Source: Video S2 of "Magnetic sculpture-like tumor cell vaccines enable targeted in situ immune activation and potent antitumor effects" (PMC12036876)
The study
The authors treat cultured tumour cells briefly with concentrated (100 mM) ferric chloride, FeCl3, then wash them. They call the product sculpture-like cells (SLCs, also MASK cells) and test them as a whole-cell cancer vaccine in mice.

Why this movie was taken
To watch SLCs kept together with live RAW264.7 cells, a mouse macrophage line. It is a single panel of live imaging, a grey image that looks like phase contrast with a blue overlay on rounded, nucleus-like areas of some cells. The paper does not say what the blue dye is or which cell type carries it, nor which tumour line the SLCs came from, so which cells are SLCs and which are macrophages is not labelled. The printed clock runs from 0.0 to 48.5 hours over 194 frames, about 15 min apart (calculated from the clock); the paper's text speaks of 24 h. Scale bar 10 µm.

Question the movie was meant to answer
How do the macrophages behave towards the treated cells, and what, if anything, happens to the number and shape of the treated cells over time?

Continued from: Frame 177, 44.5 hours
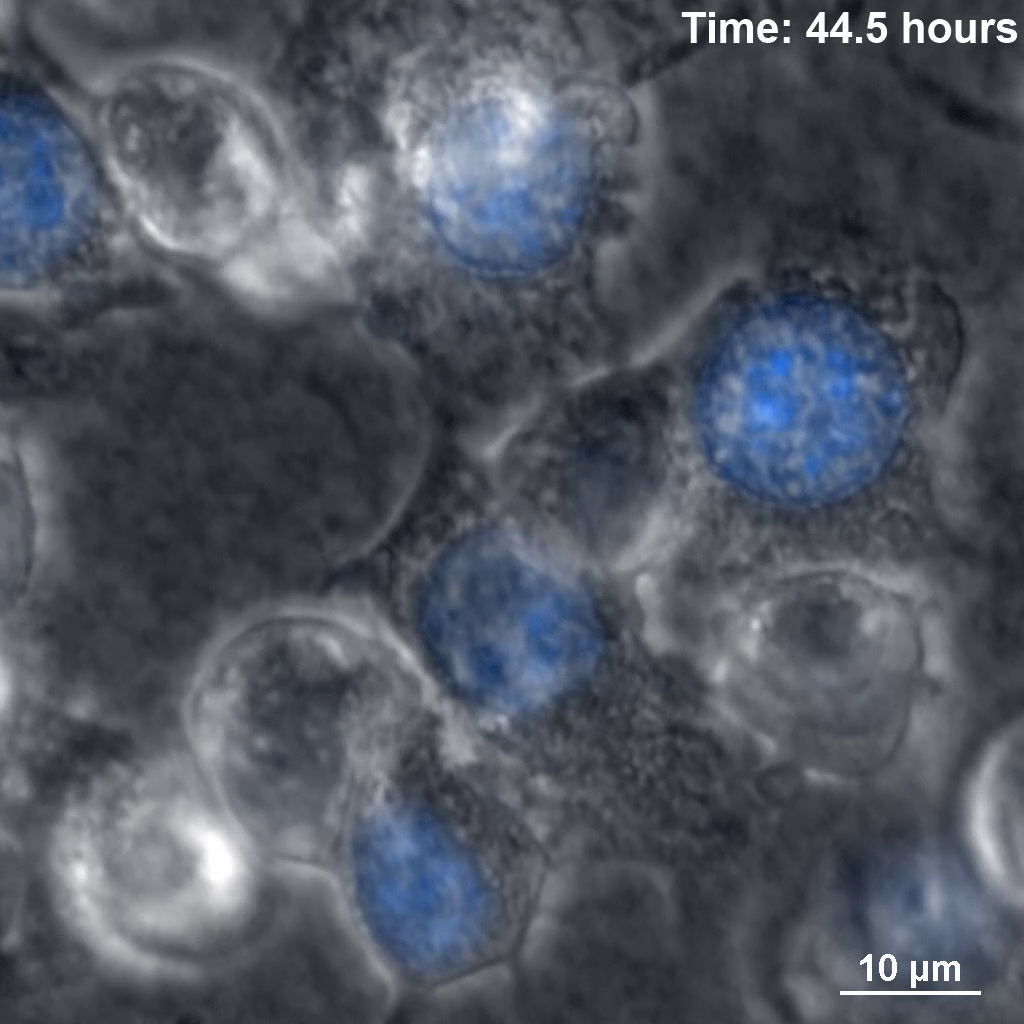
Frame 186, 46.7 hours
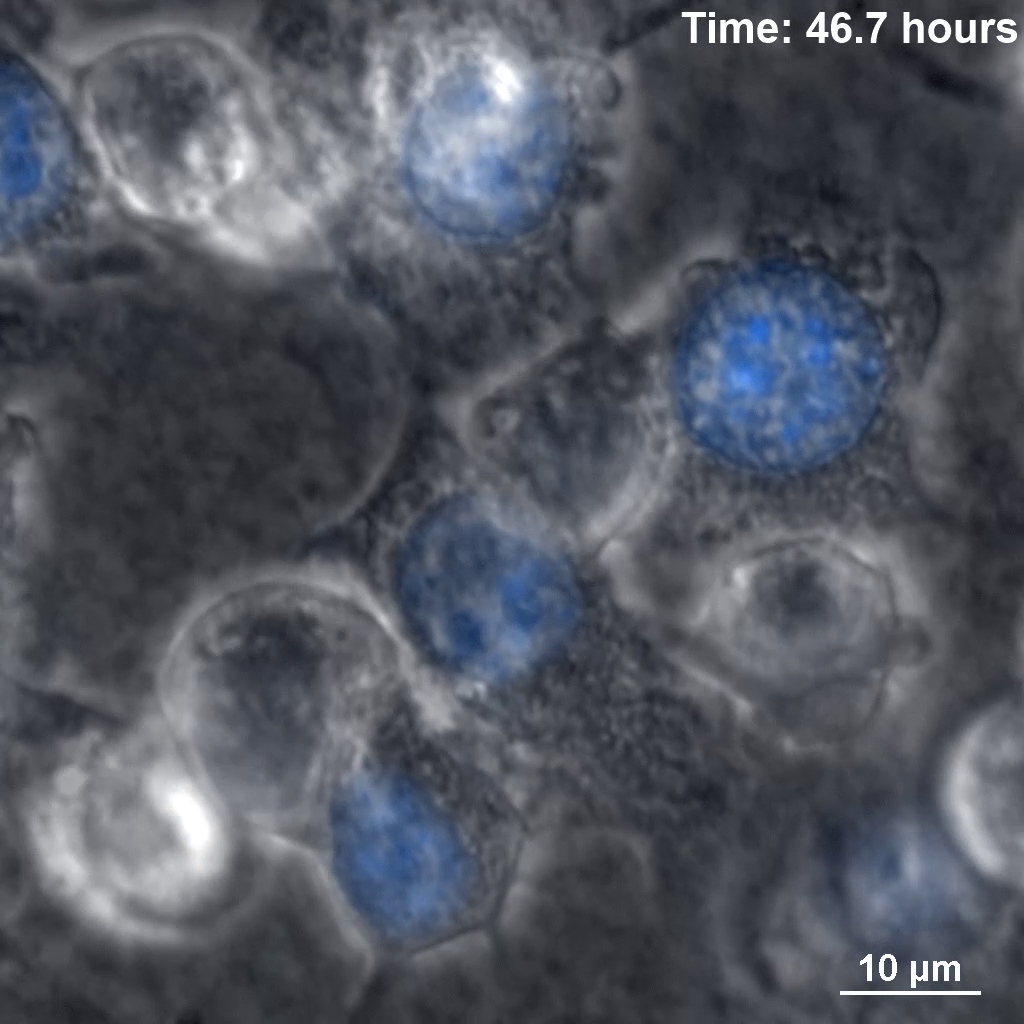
The gap cell, still probably a macrophage, recovers from its recoil and reveals more of its internal compartments. Its kinked upper edge straightens by 45.0-46.0 hours. From 45.7 hours a ring-like body about 2 µm wide appears near its free tip, and by 46.5-46.7 hours granules stand out beside it. They may be macropinosomes or phagosomes, since macrophages continually take in fluid and particles, but ordinary vacuoles or a focus change could look similar. No fragment is seen leaving a target, so this does not show biting.

The cell between the two uppermost marked cells spreads its bright lower fold into a tapered sheet by 45.2-45.5 hours, then gathers it by 46.0, another reversible protrusion. The cell below the right-hand marked cell draws out a lower point by 45.5 hours and is broad again by 46.7.

Bright folds stay over the uppermost central nucleus without enclosing it. All five marked nuclei keep their form and spacing through a shared 2.8 µm drift, so the probable SLCs still show no evident dismantling.

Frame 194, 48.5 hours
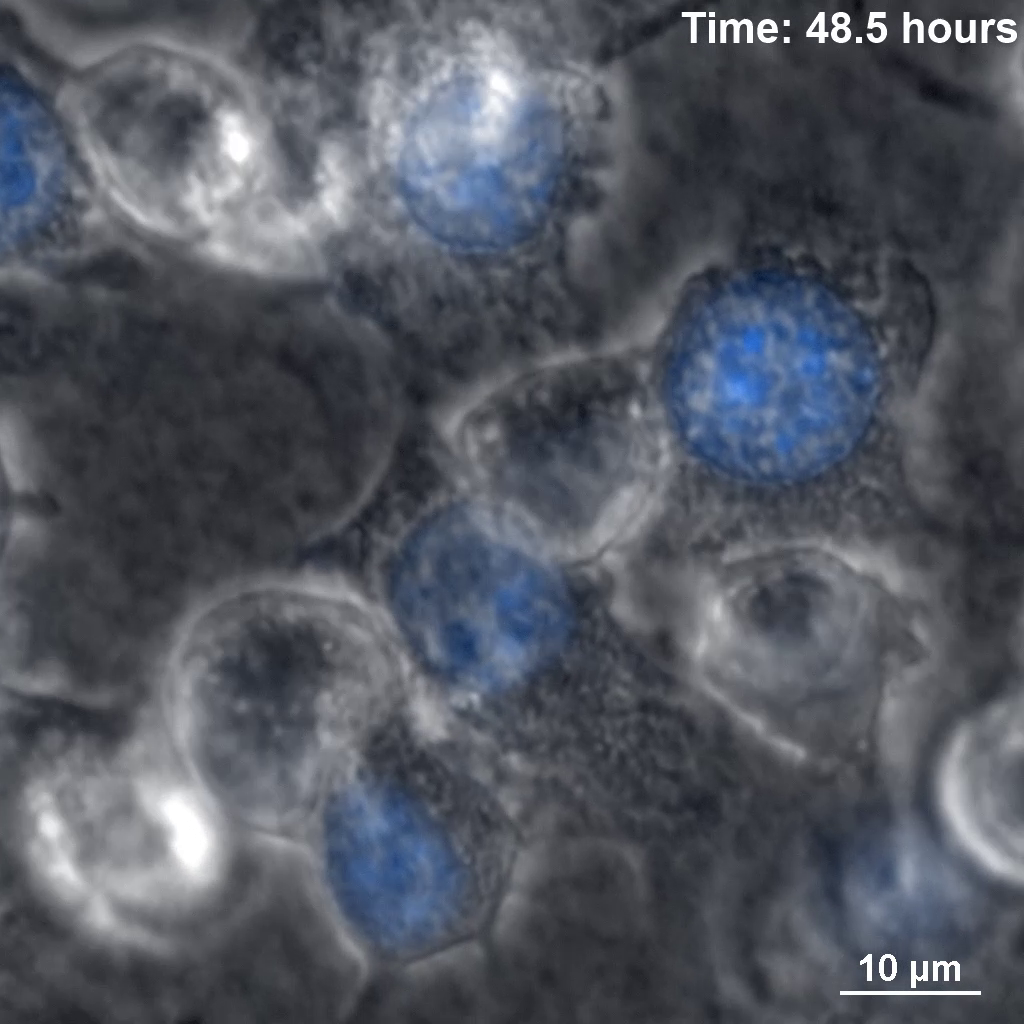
The unmarked cells, still probably macrophages, remain motile to the end, and the marked targets remain intact. The gap cell keeps its straight upper edge through 48.0 hours, then bows it outward into a dome by 48.5, still touching both marked neighbours. Released edge tension or fresh protrusion could explain this. Its ring-like body and granules come and go, so focus may govern their visibility, and they remain weak evidence for uptake.

The cell below the right-hand marked cell sends out small lobes by 47.7 hours and a tapered point by 48.0, then partly gathers it. The bright rounded cell's ring reopens into a horseshoe.

All five marked nuclei keep their shape and spacing through a shared drift of about 1 µm. Fine texture in the right-hand marked cell's nucleus and cytoplasm still closely matches its pattern at 2 hours, while texture in the unmarked cells has turned over, as expected of fixed beside living cells. Prolonged contact has produced no visible engulfment or loss of targets. Stiffness could protect against biting, but stiffened, antibody-coated targets elsewhere were bitten less and engulfed whole more (PMC12716991), so poor recognition, firm attachment or excessive size may matter as much. Unlabelled identities and bites too small to see limit that conclusion.

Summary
Live cells, probably RAW264.7 macrophages, explore inert cells that are probably the SLCs. Brief exposure to ferric iron probably coagulated or cross-linked the tumour cells' proteins, so they keep their spread form while actin-driven macrophages remodel around them. From 0.7 hours one macrophage lies as a crescent along the central marked cell. By 2.8 hours another appears in the gap between that cell and its right-hand neighbour; it rounds up and flattens there repeatedly until 48.5 hours. The crescent-shaped cell fills out by 13 hours and reaches a second target, the lowest marked cell, at 24.7 hours. The cell below the right-hand marked cell spreads a thin skirt from about 21 hours, keeps it through 38 hours, and then extends its body into it. Bright folded material lies over the uppermost central nucleus from the start and waxes and wanes. No phagocytic cup closes. All five marked nuclei keep their outlines, and those fully in view keep their spacing within about 1 µm apart from shared drift. Their marker signal rises together over the first 8-9 hours and falls by nearly half across the recording gap before 24.7 hours; the fall is probably an imaging change.

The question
The movie answers partly. The unmarked cells approach, press against and spread along the marked cells, but none visibly engulfs or dismantles one. Five marked nuclei are present throughout, in the same arrangement. In the right-hand marked cell the fine texture of nucleus and cytoplasm at 48.5 hours still correlates at about 0.9 with that at 2 hours, while texture in the unmarked cells loses almost all resemblance. That supports fixed cells beside living ones. So does the study's other movie, where nuclei of PLC-PRF-5 cells turning into SLCs become granular within about half a minute without changing outline. Number and shape are therefore stable here well beyond 24 hours. The movie cannot confirm which cells are SLCs, exclude nibbling below resolution, or show why the targets persist. Stiffness alone is not a full explanation: elsewhere, mild glutaraldehyde stiffening of antibody-coated targets nearly abolished biting but increased whole-cell engulfment (PMC12716991). Large, attached or poorly recognised targets could also escape. Five cells in one field, without untreated or conventionally killed targets, give no comparison.

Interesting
1. Unmarked cells acquire a faint nuclear tint. In the cell below the right-hand marked cell it rises from background at 12.0 hours to about twice background by 18 hours, although the cell was already in focus. Slow staining by dye in the medium, dye leaking from SLCs, or ingested material could cause it. I am fairly sure of the tint, unsure of its source. Test: prelabel the SLCs covalently, label the macrophages separately, and image in three dimensions.

2. No macrophage visibly divides in 48.5 hours, although RAW264.7 cultures elsewhere usually double within a day. Residual iron, activation or phototoxicity could arrest them. With few cells and recording gaps, confidence is low to moderate. Test: EdU incorporation, with iron chelation and unilluminated controls.

3. All five marked nuclei brighten about 1.5- to 2.3-fold by 8-9 hours. Dye slowly penetrating iron-coagulated chromatin would explain this; an exposure change could too, and display clipping hides any later rise. I am sure of the early rise, unsure of its cause. Test: fixed exposure with a fluorescent reference, comparing FeCl3-treated with aldehyde-fixed cells.

